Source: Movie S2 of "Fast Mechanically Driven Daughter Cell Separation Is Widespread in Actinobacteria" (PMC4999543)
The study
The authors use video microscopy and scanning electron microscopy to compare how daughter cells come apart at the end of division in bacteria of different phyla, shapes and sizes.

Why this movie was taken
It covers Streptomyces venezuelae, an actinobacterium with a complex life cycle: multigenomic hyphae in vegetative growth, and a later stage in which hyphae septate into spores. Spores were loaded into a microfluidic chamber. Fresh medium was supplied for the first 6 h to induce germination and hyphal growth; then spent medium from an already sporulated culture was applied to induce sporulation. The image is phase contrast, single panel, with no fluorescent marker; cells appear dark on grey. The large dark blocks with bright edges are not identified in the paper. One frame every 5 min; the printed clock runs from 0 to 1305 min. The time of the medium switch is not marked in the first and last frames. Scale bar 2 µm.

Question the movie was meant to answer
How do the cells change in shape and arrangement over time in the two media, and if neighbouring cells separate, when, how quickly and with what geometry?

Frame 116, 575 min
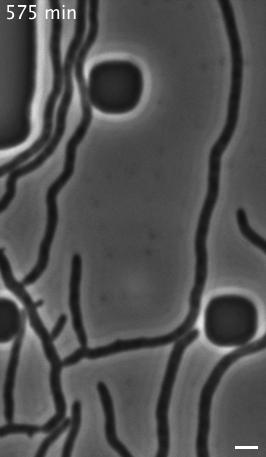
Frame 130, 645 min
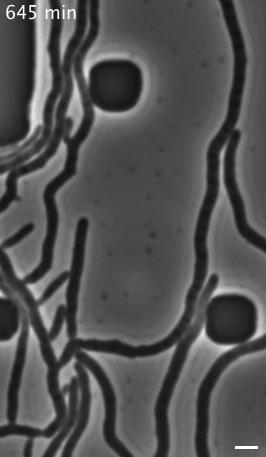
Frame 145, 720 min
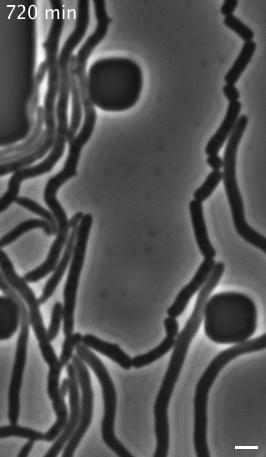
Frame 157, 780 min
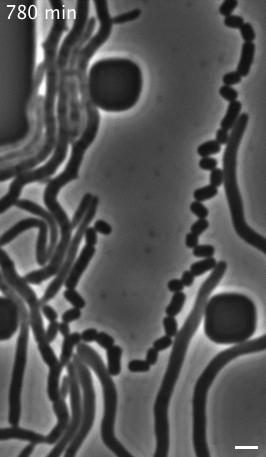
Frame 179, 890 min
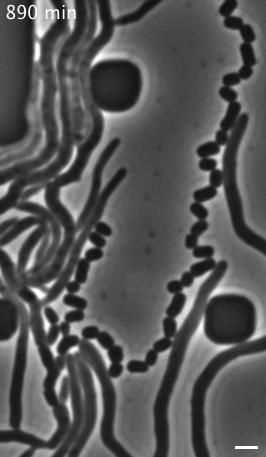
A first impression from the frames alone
Many joints along one hypha open within a single 5 min interval after a long quiet period. Seen: the branch is nearly smooth at 715 min and has about ten open joints at 720 min, whereas neighbouring hyphae in the same medium stay smooth. Known: the study is about how daughters part, and rapid hinge opening fits mechanical fracture. What remains unexplained is the coordination over tens of micrometres. Inference: opening of one joint may jolt or bend its neighbours past their failure point (an avalanche), or all septa may have matured together and a small osmotic or pressure change triggered them. Confinement to one hypha argues against a purely external trigger unless only this hypha was ready.

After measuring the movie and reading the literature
A filament snaps into spores in bursts
One Streptomyces filament opened about 14 of some 24 joints within two consecutive five-minute frames and became a zigzag of hinged spores while three neighbours stayed smooth; the authors already describe and picture this event as a 'chain reaction'.

When Streptomyces venezuelae sporulates, a long hypha is cut by internal walls and the compartments then part as spores. The flagged event is that parting, on the first branch to sporulate in view. What could not be tested comes first: at one frame per 5 min, the cause of the burst cannot be determined, and the one test of coupling between neighbours that could be run was null.

The event itself is real. By eye, about 14 of 24 joints on this branch first appear open at 720 or 725 min (8 and then 6), with 3 dated earlier and 7 later. Image change along the branch rises about eightfold at 720 min, while 3 of 3 measured neighbours show no such jump and still look smooth at 1305 min. Pillars, focus and grey level do not jump. The traced length grows by about 10% as the filament becomes a zigzag. The automatic kink count found only one kink at 720 min because it misses shallow hinges, so the count there depends on eye.

The first description is too strict. The burst covers two intervals, with precursors and stragglers. It is not unique: a second branch bursts at 780-785 min. It is not universal either: it is clear in 2 of 4 hyphae seen to form chains, and a third opens mostly step by step.

Does one joint set off the next? The order of opening along the branch is indistinguishable from random, and in the short 10-ms clip one joint snaps without followers. Neither excludes a fast effect along the whole hypha. Shared ripening of all joints is the simplest account, and published work on synchronous septation and spore timing agrees with it. My evidence that only this branch was ripe is weak: it looks banded from about 645 min, but contrast and spectral measurements do not establish when the bands arose or separate it from its neighbours. I also withdraw an earlier suggestion that scattered joints fail first and the rods between them divide later.

The source paper already reports the finding. It names a 'chain reaction', suggests tension from adjacent snapping, and cites this movie. Figure S4 shows this same hypha from 710 to 725 min, and Figure 2H shows the hinges by electron microscopy. What I add is counts and a low-powered null test, not a new phenomenon.

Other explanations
1. Joint-to-joint avalanche as the main cause (about 20%). For: strong clustering in time in branch A; the authors propose tension from adjacent snapping. Against: no neighbour ordering; a single joint snaps without followers in the short S1 clip; a third hypha opens mostly stepwise. A fast or long-range mechanical effect over the whole hypha is not excluded.
2. External osmotic, flow or pressure step acting on ripe joints (about 8%). For: would explain a sudden start. Against: no pillar or focus change at 145; B burst separately at 780. Chamber pressure was not available.
3. Buckling from growth against contacts (about 8%). For: the base of A bends to a V beforehand. Against: length flat at 135-144, then rises with opening.
4. Chance clustering of unrelated openings (about 3%). Against; but that test was post hoc.
5. Imaging artefact or splice (<1%). Against: a check and the same event in Fig S4.

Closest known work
PMC4999543 (source, opened in passages plus figures): the same event, same hypha and same tension idea. Left as new: only my joint counts, the precursors, the 2-of-4 tally and a null order test, none of which is a new phenomenon. PMC4852455 (opened, passages): synchronised septation of S. venezuelae sporogenic hyphae and time to spore separation; 15-min frames, no snapping cascade in the passages read. PMC8748795 (opened, passages): same spent-medium microfluidic approach, Z-ladders to spore chains; no snapping in the passages read. PMC4852450 (search abstract only, not opened): up to a hundred Z rings almost simultaneously in S. coelicolor.

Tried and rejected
First centreline tracing gave about 20 false kinks on smooth hyphae and was dropped. The refined one rejects smooth hyphae but undercounts at 145; its branch B trace partly leaves the hypha at 158 and its branch A trace runs off at the base before frame 135. Banding by core contrast and by spectrum did not establish when septa appear or that neighbours lack them; some neighbour windows at 575-595 min are contaminated because the hypha had not yet filled them. Dispersed-first spacing: tested, not supported. Constant-rate null: rejected, but post hoc. Drift, focus and splice: rejected. Searches 17, 22, 24 and 25 found no closer openly available paper than the source.

